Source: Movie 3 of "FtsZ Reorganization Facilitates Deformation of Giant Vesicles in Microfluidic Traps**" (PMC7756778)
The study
The authors build a microfluidic chip whose narrowing PDMS traps capture and squeeze giant unilamellar vesicles (GUVs), and use it to test how compartment shape and membrane tension affect the bacterial division protein FtsZ inside. No living cells are filmed.

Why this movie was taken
It is a continuous time-lapse of one GUV in a trap while the flow is changed between -20 and +5 µl/h to push the vesicle in and out. The GUV contains purified FtsZ-YFP-mts, which binds the membrane directly through its membrane targeting sequence, in polymerizing conditions. Three panels show the same field: left, FtsZ-YFP-mts (green); middle, the lipid membrane dye DOPE-ATTO655 (red); right, transmitted light (DIC), showing the vesicle and the trap walls, which narrow and carry small indentations designed to mimic the neck of a division site. Confocal images; the clock shows minutes:seconds, from 00:00 to 15:30, with 32 frames about 30 s apart. Scale bar 10 µm.

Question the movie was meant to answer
How do the vesicle's shape, its membrane and the FtsZ signal behave as the flow is varied?

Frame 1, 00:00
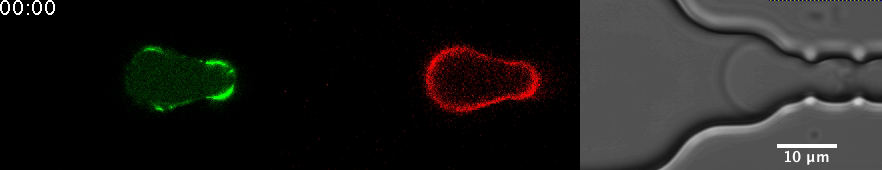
The system is a minimal stand-in for bacterial division: a lipid vesicle enclosing one division protein. FtsZ is a tubulin relative that binds GTP and polymerises into filaments. In bacteria, adaptors such as FtsA and ZipA anchor these to the membrane, and they assemble into a treadmilling ring at midcell. Here the membrane targeting sequence replaces the adaptors, so FtsZ-YFP-mts can bind the inner leaflet itself. The chip supplies the shape a dividing cell would make for itself, and changing flow will test whether FtsZ follows, resists or reshapes the deforming membrane.

At the start the vesicle is already wedged in the trap as a pear about 18 µm long, its broad rear in the funnel and a narrower nose reaching about 5 µm past the first pair of indentations. The lipid dye outlines one continuous membrane, so the vesicle is intact. FtsZ is far less even: it is concentrated along the flanks of the nose, with small patches on the sides of the bulb, little at the rear pole and a dim pool in the lumen. Because lipid shows no matching enrichment, this is probably polymer bound to particular membrane regions. Curvature, confinement or chance assembly could each explain the bias, and one frame cannot separate them.

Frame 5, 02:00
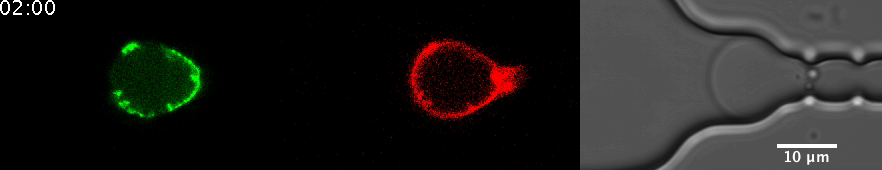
The vesicle has backed out of the neck and rounded up, probably because the flow pushing it in was relaxed or reversed. For the first 90 s it held its pear shape while FtsZ kept reorganising: the two flank bands merged into a continuous coat around the nose, and patches reached the rear. The membrane-bound polymer is therefore dynamic even at nearly constant shape. The nose then withdrew between 01:30 and 02:00, leaving a body about 15 µm long.

A rounder vesicle needs less membrane for the same volume, so tension has probably fallen. FtsZ now forms a front cap and thicker clumps, some projecting inward where the lipid also looks thickened. The clumps may be filaments winding into small rings: in another squeezed vesicle from this study, filmed at its surface, parallel filaments became rings about 1 µm wide on release, and inside other deflated vesicles such rings bulge the membrane (PMC8175707). This section does not resolve rings, so bunching of polymer in slack folds would look similar.

The dense lipid mass at the nose, first seen at 01:30, carries almost no FtsZ. It could be excess membrane that FtsZ has not entered, or external lipid debris, as the granules seen there in transmitted light suggest.

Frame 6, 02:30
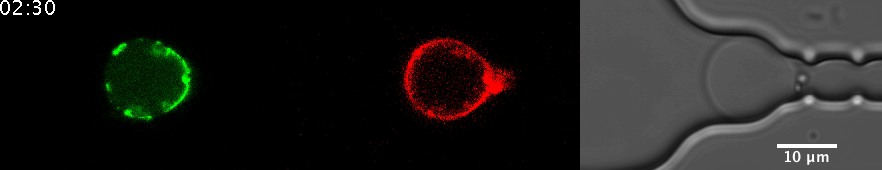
The vesicle keeps relaxing out of the constriction. Its body shortens to about 14 µm and widens to about 13 µm, and the front backs away from the first indentations by more than 1 µm. This is nearly the sphere expected once squeezing eases, which probably leaves membrane to spare.

FtsZ does not disperse as the shape constraint weakens. It stays as an unbroken front cap of uneven thickness, with separate patches along the sides, while the rear becomes barer. Lipid thickens and projects inward at the upper front and lower side, where FtsZ clumps also lie. That match strengthens the idea that polymer and locally gathered membrane go together, but does not show which causes which. The patches' changed positions could reflect polymer turnover, sliding with the membrane or rotation of the vesicle.

The lipid mass and granules retreat with the nose, so the mass is probably attached, though reversed flow could carry loose debris the same way. It looks more compact and still lacks FtsZ.

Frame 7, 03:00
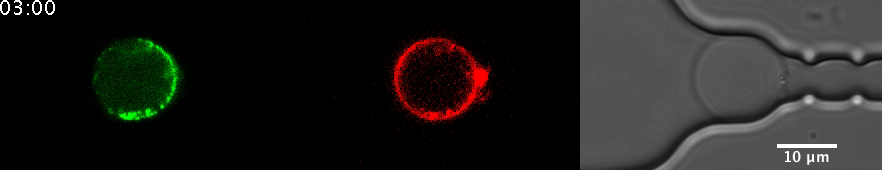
The vesicle has now relaxed to a near-sphere about 14 µm across and slid back roughly 2 µm into the funnel. With almost no squeeze left, bending and surface tension can round it up, and the tapered front has given way to a smooth curve.

FtsZ keeps its polarity: polymer lines the front from top to bottom as a beaded arc, while the rear is nearly bare. Curvature is now almost uniform, so current shape alone cannot explain this bias; it is probably a memory of earlier assembly. The upper rear patch has faded, through disassembly or by turning out of the focal plane. The lower patch has lengthened and still matches thickened lipid, as expected if polymer and slack membrane are gathered together.

The lipid mass now sits as a compact knob outside the front contour, with the FtsZ arc passing beneath it. That favours attached external lipid, or a membrane pocket closed to the lumen, over an open fold that FtsZ could enter.

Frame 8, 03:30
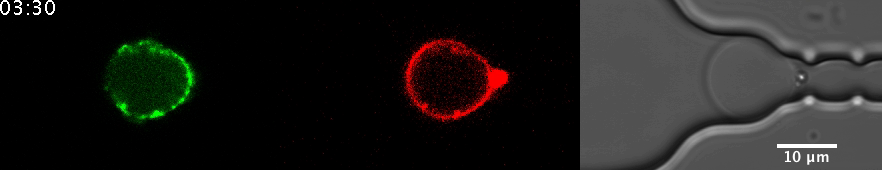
The vesicle has reversed direction and is being pressed back into the funnel, probably because flow again drives it inward. Its rear advances about 2 µm and its front slightly more, so the near-sphere stretches to roughly 15 µm and its front begins to taper. Such shallow confinement needs little extra membrane area, which slack membrane could supply, so tension has probably risen only modestly.

FtsZ rides forward with the membrane and still lines the front, while the rear pole stays sparse. Polymer has reappeared along the upper rear side, and the long lower patch now shows as separate clumps, still accompanied by thickened lipid. Vesicle rotation, sliding or polymer turnover could each produce this within 30 s.

The lipid mass and its granule keep station ahead of the nose through the reversal, which strengthens the case for attachment. The mass now joins the front through a broad, tapering base but still lacks FtsZ, whose arc continues beneath it.

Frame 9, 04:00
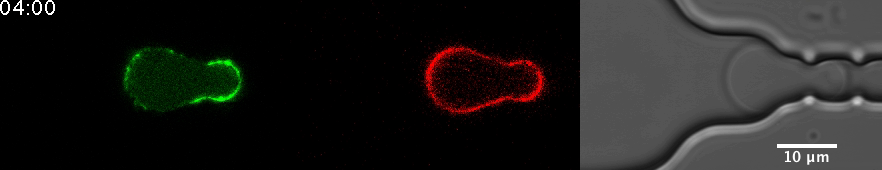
The vesicle's front has been driven through the first pair of indentations, presumably by inward flow, recreating a division-like neck. The front advances nearly 8 µm and the rear about 3 µm, so the body stretches to roughly 19 µm and a rounded nose lobe forms ahead of the neck. The trap walls impose this neck; FtsZ does not have to pull it in.

Such stretching needs extra membrane area. The lipid clumps and inward projections are gone and the outline is smooth, so stored slack has probably been drawn out and tension has risen. FtsZ's clumps along the sides have flattened into thin lines. If the clumps were small rings, this is their probable opening into filaments lying along the tightened membrane, although polymer spread out as folds unfold would look similar. FtsZ now coats the nose lobe and lower neck, more strongly than lipid does, rather than forming a band at the neck. Some also lines the formerly sparse rear, through sliding, rotation or reassembly.

The front lipid mass and its granule have vanished. Detachment would undercut the attachment I favoured; absorption would make the mass a membrane reserve. The frames cannot decide.

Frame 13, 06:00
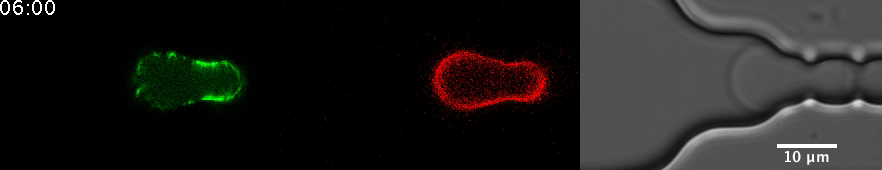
The vesicle stays lodged in the neck, but FtsZ redistributes along the nose. Within 30 s the FtsZ signal nearly disappears from the nose tip and intensifies along both flanks, while lipid still outlines the tip; this is protein reorganisation rather than loss of membrane. Until 05:30 the bands lie mostly ahead of the neck. Their return after recapture makes chance assembly, which I considered at 00:00, less likely. Filaments may favour the tubular curvature of the flanks over the domed tip, though wall confinement could contribute. The bands could be a sleeve of filaments seen in section.

The nose edges forward until about 05:00. By 06:00 it has withdrawn slightly and the body is about 1 µm shorter. The bands persist but have shifted rearward to straddle the neck, so FtsZ is now strong on both of its sides. The neck does not narrow, as expected if polymer slid back with the membrane or reassembled there without constricting it. A thin FtsZ arc lines the tip again, and the rear bulb carries scalloped clumps. Falling tension probably lets filaments there curl and the membrane ruffle, but the broader lipid outline could also reflect a focal shift.

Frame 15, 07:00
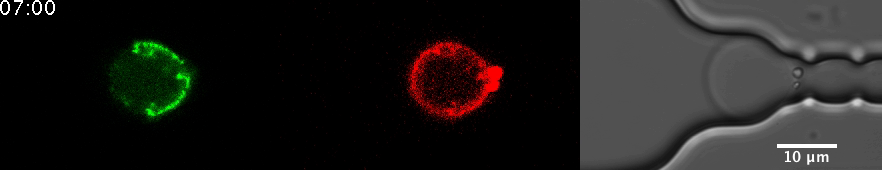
The vesicle recoils from the neck and rounds up, probably because flow has turned outward again. Until 06:30 it stays elongated, but lipid already spills from its nose tip as a ragged extension. By 07:00 the front has retreated about 8 µm and the rear about 4 µm, leaving a near-sphere 13 to 14 µm across.

Rounding leaves surplus membrane. The lipid mass that vanished on stretching at 04:00 has returned at the nose, now bright and two-lobed, with two small vesicle-like bodies in transmitted light. This shifts my view from external debris toward a reversible membrane reserve, probably outward buds or tubes that take up slack, although flow could have brought lipid back. It still lacks FtsZ.

FtsZ kept its flank bands at 06:30, and the collapsing nose probably carried that polymer into the beaded front arc, explaining the front-rear bias as retention. Rear patches have faded. Inward FtsZ hooks again match lipid thickened on the inner side of the rim, so their return on relaxation strengthens the link between slack and FtsZ clumping. Filaments curling into rings on small membrane deformations would look like this when cut obliquely, but the frames do not show whether FtsZ drives it.

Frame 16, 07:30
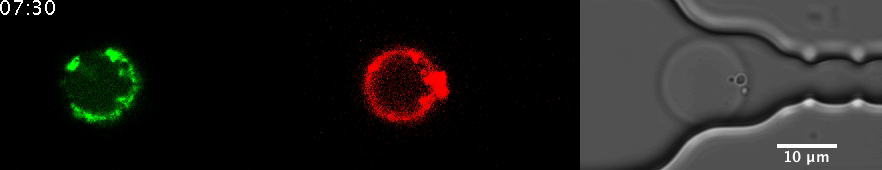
The outward flow has now carried the vesicle about 8 µm back into the funnel, almost clear of the walls. It travels with little further change of shape, as a sphere about 13 µm across, so it was already nearly relaxed at 07:00 and its tension is probably low.

FtsZ nevertheless keeps rearranging. The beaded front arc breaks into clumps, a separate patch appears at the upper rear, and polymer extends along the underside, weakening the front-rear bias although part of the rear stays sparse. Neck confinement is therefore not needed to maintain FtsZ clusters. Rotation, sliding or polymer turnover could have moved them. Lipid thickens at several of the same sites, as expected if polymer and slack membrane gather together.

The lipid mass travels with the front through this long retreat, further favouring attachment. It now has an inward wedge, and small bodies overlap the vesicle's edge. FtsZ beads lie near the wedge but leave the outer part bare, so inward folds may be accessible to FtsZ while the outer mass is not, though out-of-plane overlap could look similar.

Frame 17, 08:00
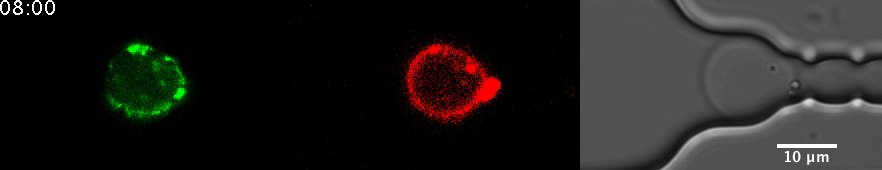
Inward flow has returned, probably after a pump change, and carries the vesicle about 7.5 µm back toward the neck. It travels almost as a whole, lengthening only to about 14 µm with a slightly tapered front as the walls close in, so its membrane is probably still fairly slack.

The front lipid mass again follows a reversal, which supports attachment, and becomes a single knob pointing into the neck. The inward wedge is gone; a separate lipid clump lies at the upper front, coinciding with a small granule within the vesicle's outline. The wedge has probably separated from the mass, becoming an internal fold or bud, though a body above or below the focal plane could look the same.

FtsZ lines this clump and gathers in a bright spot at the knob's base, leaving the knob itself bare. The upper rear patch has gone, leaving one patch at the top, also rich in lipid, and finer beads below; sliding or rotation could explain this as well as turnover. The rear remains sparse.

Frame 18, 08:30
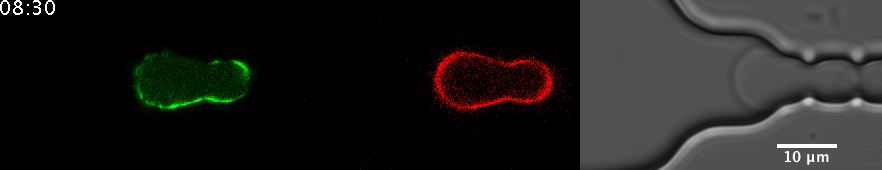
The vesicle has been pushed through the first indentations again, presumably by inward flow, making it a two-lobed dumbbell with an imposed neck. The front advances about 10 µm and the rear about 5 µm, stretching the body to roughly 19 µm.

The front lipid mass, internal lipid clump and granules disappear together, and the membrane outline becomes smooth. This repeats 04:00, so loss on squeezing and return on relaxation now favour a reusable membrane reserve over chance debris. The internal clump was therefore probably still connected to the membrane, although escape from the focal plane remains possible. Tension has probably risen as slack was drawn out.

FtsZ's beads flatten into a nearly continuous line along the underside, through the neck to the nose, with a bright arc on the nose's upper shoulder. The upper neck is sparse, so FtsZ forms no evident ring there. The spots seen inside the outline at 08:00 are gone and the lumen is dimmer, so there is no sign that clumps dissolved into free FtsZ. Small rings opening into filaments as the membrane tightens would explain this better, though unfolding could spread polymer in much the same way.

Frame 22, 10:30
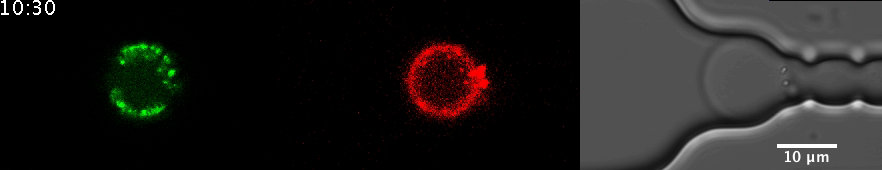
The vesicle stays squeezed at about 19 µm until 09:30, draws its nose in by about 1 µm at 10:00, then recoils within 30 s to a sphere, probably as flow turns outward. During the hold, FtsZ fades and brightens again on the nose shoulder, then lines the tip, while the neck stays about 7 µm wide. By 09:30 its line along the underside has broken into beads 1 to 1.5 µm apart, before the body shortens. Beading therefore does not need gross rounding; filaments bundling or starting to curl into rings, or a slow fall in tension too small to change length, could produce it.

On recoil the beads become coarse clumps at the top, bottom and front, with gaps at both front and rear, so the front bias of earlier releases is lost. Some sit inside the rim beside lipid thickenings. This section is only about 12 µm across, smaller than the vesicle appeared after the earlier releases, so it probably lies off the equator, where rings or folds on the sloping membrane would appear inside the outline.

The two-lobed lipid mass and granules return at the nose with this second release after recapture, strengthening the case for a reusable membrane reserve. FtsZ reaches its base but not its outer part.

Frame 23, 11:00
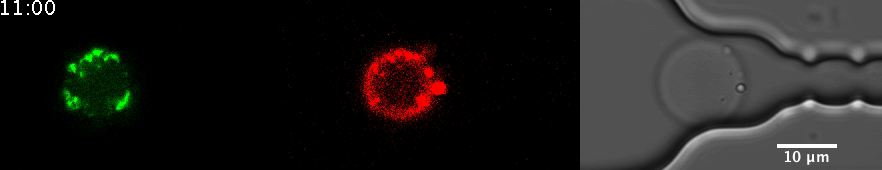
The outward flow has probably carried the vesicle on, about 7 µm back into the funnel, nearly clear of the walls. Its size and roundness barely change, so it was already relaxed at 10:30 and tension is probably still low.

FtsZ nevertheless coarsens. The beads become fewer, larger clumps along the top, on both rear flanks and at the lower front, leaving the underside and mid-front nearly bare. The lower rear clump now shows small dark centres edged by FtsZ, the pattern expected of rings about 1 µm wide packed together. Without the squeeze, filaments probably curl into such rings and neighbouring patches gather, though rotation or turnover could contribute to their new positions. The front bias has not returned. Lipid thickens beneath the top and lower-front clumps, again pairing polymer with gathered membrane.

The two-lobed lipid mass resolves into a bright outer knob and two smaller bodies at the front edge, with granules at similar positions. They travel with the vesicle, suggesting the reserve comprises several attached buds or folds. FtsZ accompanies the lower body but leaves the knob bare, so these lipid structures probably differ in accessibility to the lumen.

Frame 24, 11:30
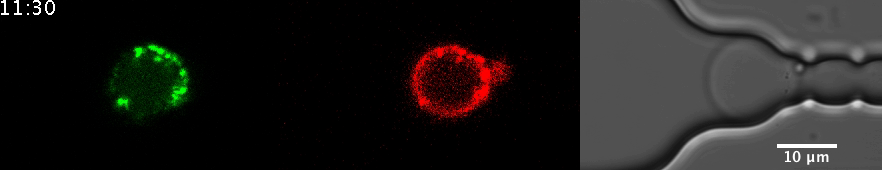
Inward flow has probably returned, carrying the vesicle about 8 µm back to the mouth of the neck. It remains a near-sphere about 13 µm across with its front just meeting the converging walls, so its membrane is probably still slack, as at 08:00.

FtsZ regains its front bias: beads now line the top and front down to the lower front clump, while the upper rear patch has gone. The lower rear and lower front clumps keep roughly their places, so rotation of the whole vesicle in the imaging plane is unlikely to explain this. Forward sliding of some patches or polymer turnover fits better, though out-of-plane motion remains possible. Lipid is thickened at the lower rear clump and at several front and top beads, so folding persists during transport.

The bright outer lipid knob becomes a dimmer, ragged extension pointing into the neck, still without FtsZ, and granules stay at the front. The reserve may be starting to unfold, but with little stretching yet, flow splaying it or a focal shift is equally plausible.

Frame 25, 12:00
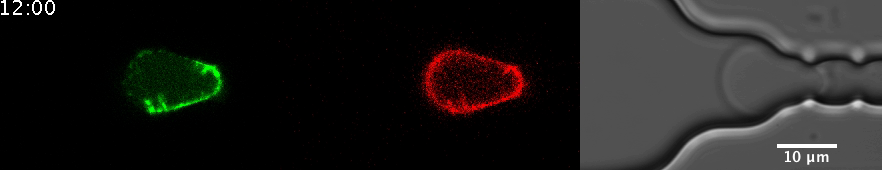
Inward flow is pressing the vesicle into the constriction for a third time. Its front advances about 6 µm, just past the first indentations, but its rear only about 2.5 µm, stretching it into a smooth cone about 16.5 µm long. With this shorter push it has not formed the clear dumbbell of 08:30, and tension has probably risen less.

The ragged lipid extension and granules vanish again, the third loss on squeezing, which further supports a membrane reserve. Some inward folds outlast it: lipid and FtsZ still hook inward at the nose's upper shoulder, and FtsZ spikes with fainter lipid project from the lower rear. The outer reserve may therefore be drawn out more readily, perhaps because FtsZ stabilises inward folds, though flow could have displaced it.

FtsZ beads become a continuous line around the nose and along the underside, which was nearly bare, while the upper flank loses most of its polymer. Unfolding probably spreads the clumps, but such redistribution also suggests sliding, rotation or turnover.

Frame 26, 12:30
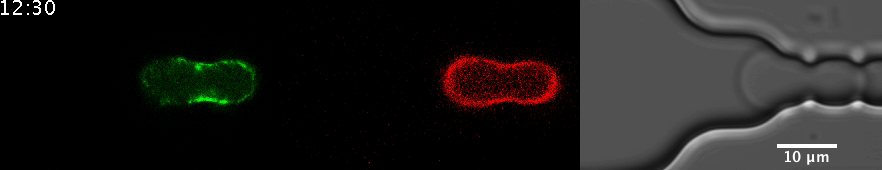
The vesicle has now been forced fully through the first indentations, completing the squeeze begun at 12:00. The front advances about 6 µm to the second pair and the rear about 3 µm, so the cone becomes a dumbbell 18 to 19 µm long. It reaches nearly the same length as at 08:30, which suggests a similar stretch.

The remaining inward folds disappear: the lower-rear spikes and nose-shoulder hook are gone, and lipid outlines a smooth membrane. My suggestion that FtsZ stabilises these folds therefore needs limiting; at most they withstand a weaker stretch.

FtsZ thins along the nose but now lies on both sides of the neck, strongly below and as a smaller patch above. This could be a partial band cut in section, like the bands that straddled the neck at 06:00 and unlike the sparse upper neck at 08:30. Neck curvature may favour it, or the wall may have held polymer back as membrane advanced. The lumen signal does not rise as the clumps vanish, so the polymer has probably stayed on the membrane as thinner filaments, partly outside this section, rather than dissolving.

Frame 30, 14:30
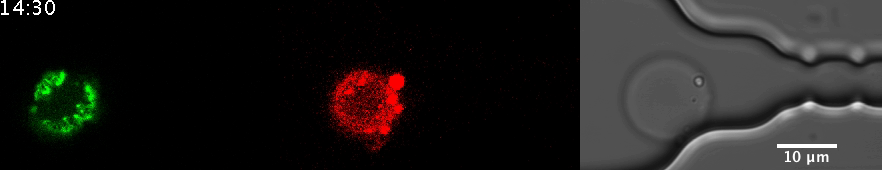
The vesicle holds its squeezed shape until 13:30, then releases in stages, probably as flow turns outward. FtsZ changes first: by 13:30 its line along the rear bulb's upper side breaks into regular short bars a little over 1 µm apart, while length is still 18 to 19 µm and lipid looks smooth. This resembles the 09:30 sequence and fits filaments bundling or curling after a small tension drop. The lipid and FtsZ signal inside the rear bulb rises in the same frame, so the section has probably moved toward sloping membrane, where filaments already there would show as bars; this case is weaker than the first. By 14:00 the nose has shortened slightly, small ring-like outlines show on the rear bulb, and a lipid knob and granule emerge at its tip, as expected if slack refills the reserve.

The upper-neck FtsZ patch vanishes by 13:00, and polymer flanks both sides again by 13:30 to 14:00 without visible neck narrowing, so any partial band is transient and non-constricting.

By 14:30 the vesicle is a sphere in the open funnel, its rear about 19 µm back. FtsZ has coarsened into clumps made of small loops and dots, probably packed rings, several matching lipid thickenings, while bright lipid buds along the front carry little FtsZ. The fluorescent outline is smaller than the vesicle in transmitted light, so the section lies off the equator and exaggerates how far inward the clumps sit.

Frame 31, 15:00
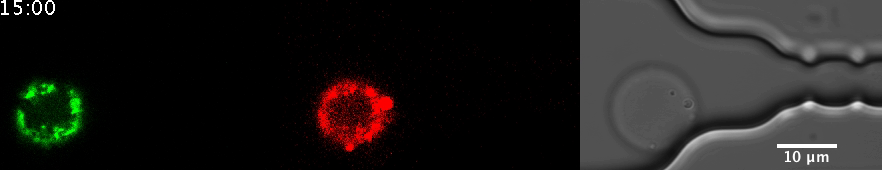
The vesicle is now free in the open funnel and drifts only about 2 µm further back, so flow is probably weak there. It stays a sphere about 13 to 14 µm across in transmitted light, as expected for a relaxed, low-tension membrane.

FtsZ keeps redistributing without wall contact. The upper-rear mass splits into smaller patches, and an arc lines the previously sparse rear, leaving little front-rear bias. Turnover, sliding, rotation or a focal shift could explain this. Small dots and loops persist within the clumps, so FtsZ is probably still in rings rather than long smooth filaments while tension is low. The section has a slightly wider outline and a clearer lumen, so it is probably somewhat nearer the equator, though still off it; some of the clumps' inward position is therefore a sectioning effect. Lipid still thickens at several FtsZ patches, including the rear arc.

The large lipid bud stays attached at the front, with FtsZ bright at its base but not in its outer part. A compact bud at the bottom may be the faint lipid tail drawn in, or another bud entering focus. The reserve thus persists while the vesicle remains unsqueezed.

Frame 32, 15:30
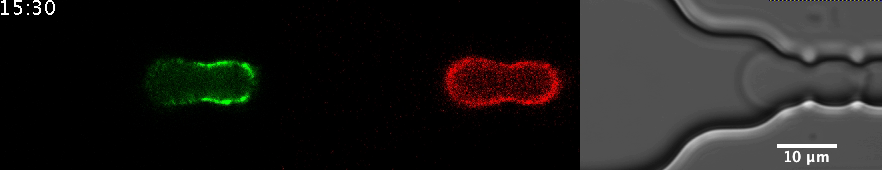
The vesicle has been driven from the open funnel back through the first indentations, presumably by inward flow, its fourth recapture in the movie. Its front travels about 29 µm and its rear about 21 µm, so the relaxed sphere becomes a dumbbell 18 to 19 µm long again, with the neck imposed by the trap. The large front bud, the bottom bud and the other lipid clumps all disappear into a smooth outline. A fourth loss on squeezing best fits a membrane reserve drawn out as tension rises, though shedding in the flow is not excluded.

FtsZ's clumps, with their dots and loops, become nearly continuous bands along both flanks of the nose, reaching through the neck, with an arc on the upper shoulder. This again fits rings opening into filaments on tightened membrane. The rear bulb keeps only faint beads and diffuse signal. Because FtsZ was spread around the rim 30 s earlier, retention from a collapsed nose, my 07:00 explanation, cannot fully account for the front bias: squeezing probably re-creates it, through sliding, reassembly or flow-driven reorientation. FtsZ lines both sides of the neck as part of these bands, but shows no isolated neck ring and no evident constriction of its own.

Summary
A lipid vesicle acts as an artificial cell. Flow and trap walls set its shape, while FtsZ-YFP-mts, which can form GTP-dependent filaments, binds its inner membrane. The vesicle began as a pear, then released and rounded up by 02:00–03:00, 07:00, 10:30 and 14:30. It was squeezed again at 04:00, 08:30, 12:00–12:30 and 15:30, reaching 18–19 µm from a relaxed diameter of about 13–14 µm that showed no lasting change.

Stretching probably raised tension and drew out slack membrane: lipid clumps and buds disappeared, and FtsZ spread into smoother lines or bands, mainly along the nose, without any rise in lumen FtsZ. Rounding left surplus membrane: buds returned and FtsZ gathered into clumps, some with the small loops expected of rings. The likely switch is filaments under tension to rings about 1 µm wide on slack membrane, as the authors report for this movie and as shows plainly in surface views of a companion vesicle. FtsZ also rearranged at nearly constant shape (04:00–04:30, 08:30–09:30, 12:30–13:30), so its pattern does not simply follow the outline. FtsZ often lined both sides of the neck (01:00–01:30, 06:00–06:30, 12:30, 15:30), but as part of longer bands; the walls kept the neck near 7 µm and FtsZ visibly constricted nothing.

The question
The movie answers this clearly for description and only partly for mechanism. As flow presumably alternated, shape switched repeatedly and reversibly between sphere and cone or dumbbell. Membrane changed from thickened and budded to smooth, and FtsZ from clumps, probably rings, to bands, probably filaments. The clearest pairs are 03:30 to 04:00, 08:00 to 08:30 and 15:00 to 15:30 for squeezing, and 06:30 to 07:00 and 10:00 to 10:30 for release. Cone and dumbbell are compared at 12:00 and 12:30.

Tension is inferred, and flow is not shown in the frames. From about 10:30 the relaxed sections lie off the equator, so clumps look further inside than they are, and rings are cut rather than seen face on. With one vesicle, one optical plane and no FtsZ-free control, the movie cannot show whether FtsZ deforms the membrane or merely gathers in folds. Inside other deflated vesicles, FtsZ-YFP-mts rings do make outward deformations (PMC8175707).

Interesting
First, FtsZ beaded at 1–1.5 µm spacing by 09:30, before the vesicle shortened. Filaments may start curling into rings spontaneously or sense a small tension drop. I am moderately sure of this order; the similar beading at 13:30 coincided with a change of optical section and is weaker evidence. Faster z-stacks at fixed pressure, with a tension probe and GTPase-deficient FtsZ, would separate these.

Second, lipid buds returned at the front after each release and vanished on squeezing, with little FtsZ in their outer parts. They may be a membrane reserve that excludes FtsZ. Reversibility is fairly secure, but continuity is not, because flow could bring or remove debris. Lipid photobleaching, a lumen dye, z-stacks and FtsZ-free vesicles would test it.

Third, squeezing repeatedly favoured FtsZ on the nose and its flanks over an isolated neck band, even when FtsZ had been spread around the rim at 15:00. Tubular curvature, wall contact or flow could cause this; I am unsure which. Traps with different neck widths and reversed orientation, with 3D imaging, would help.

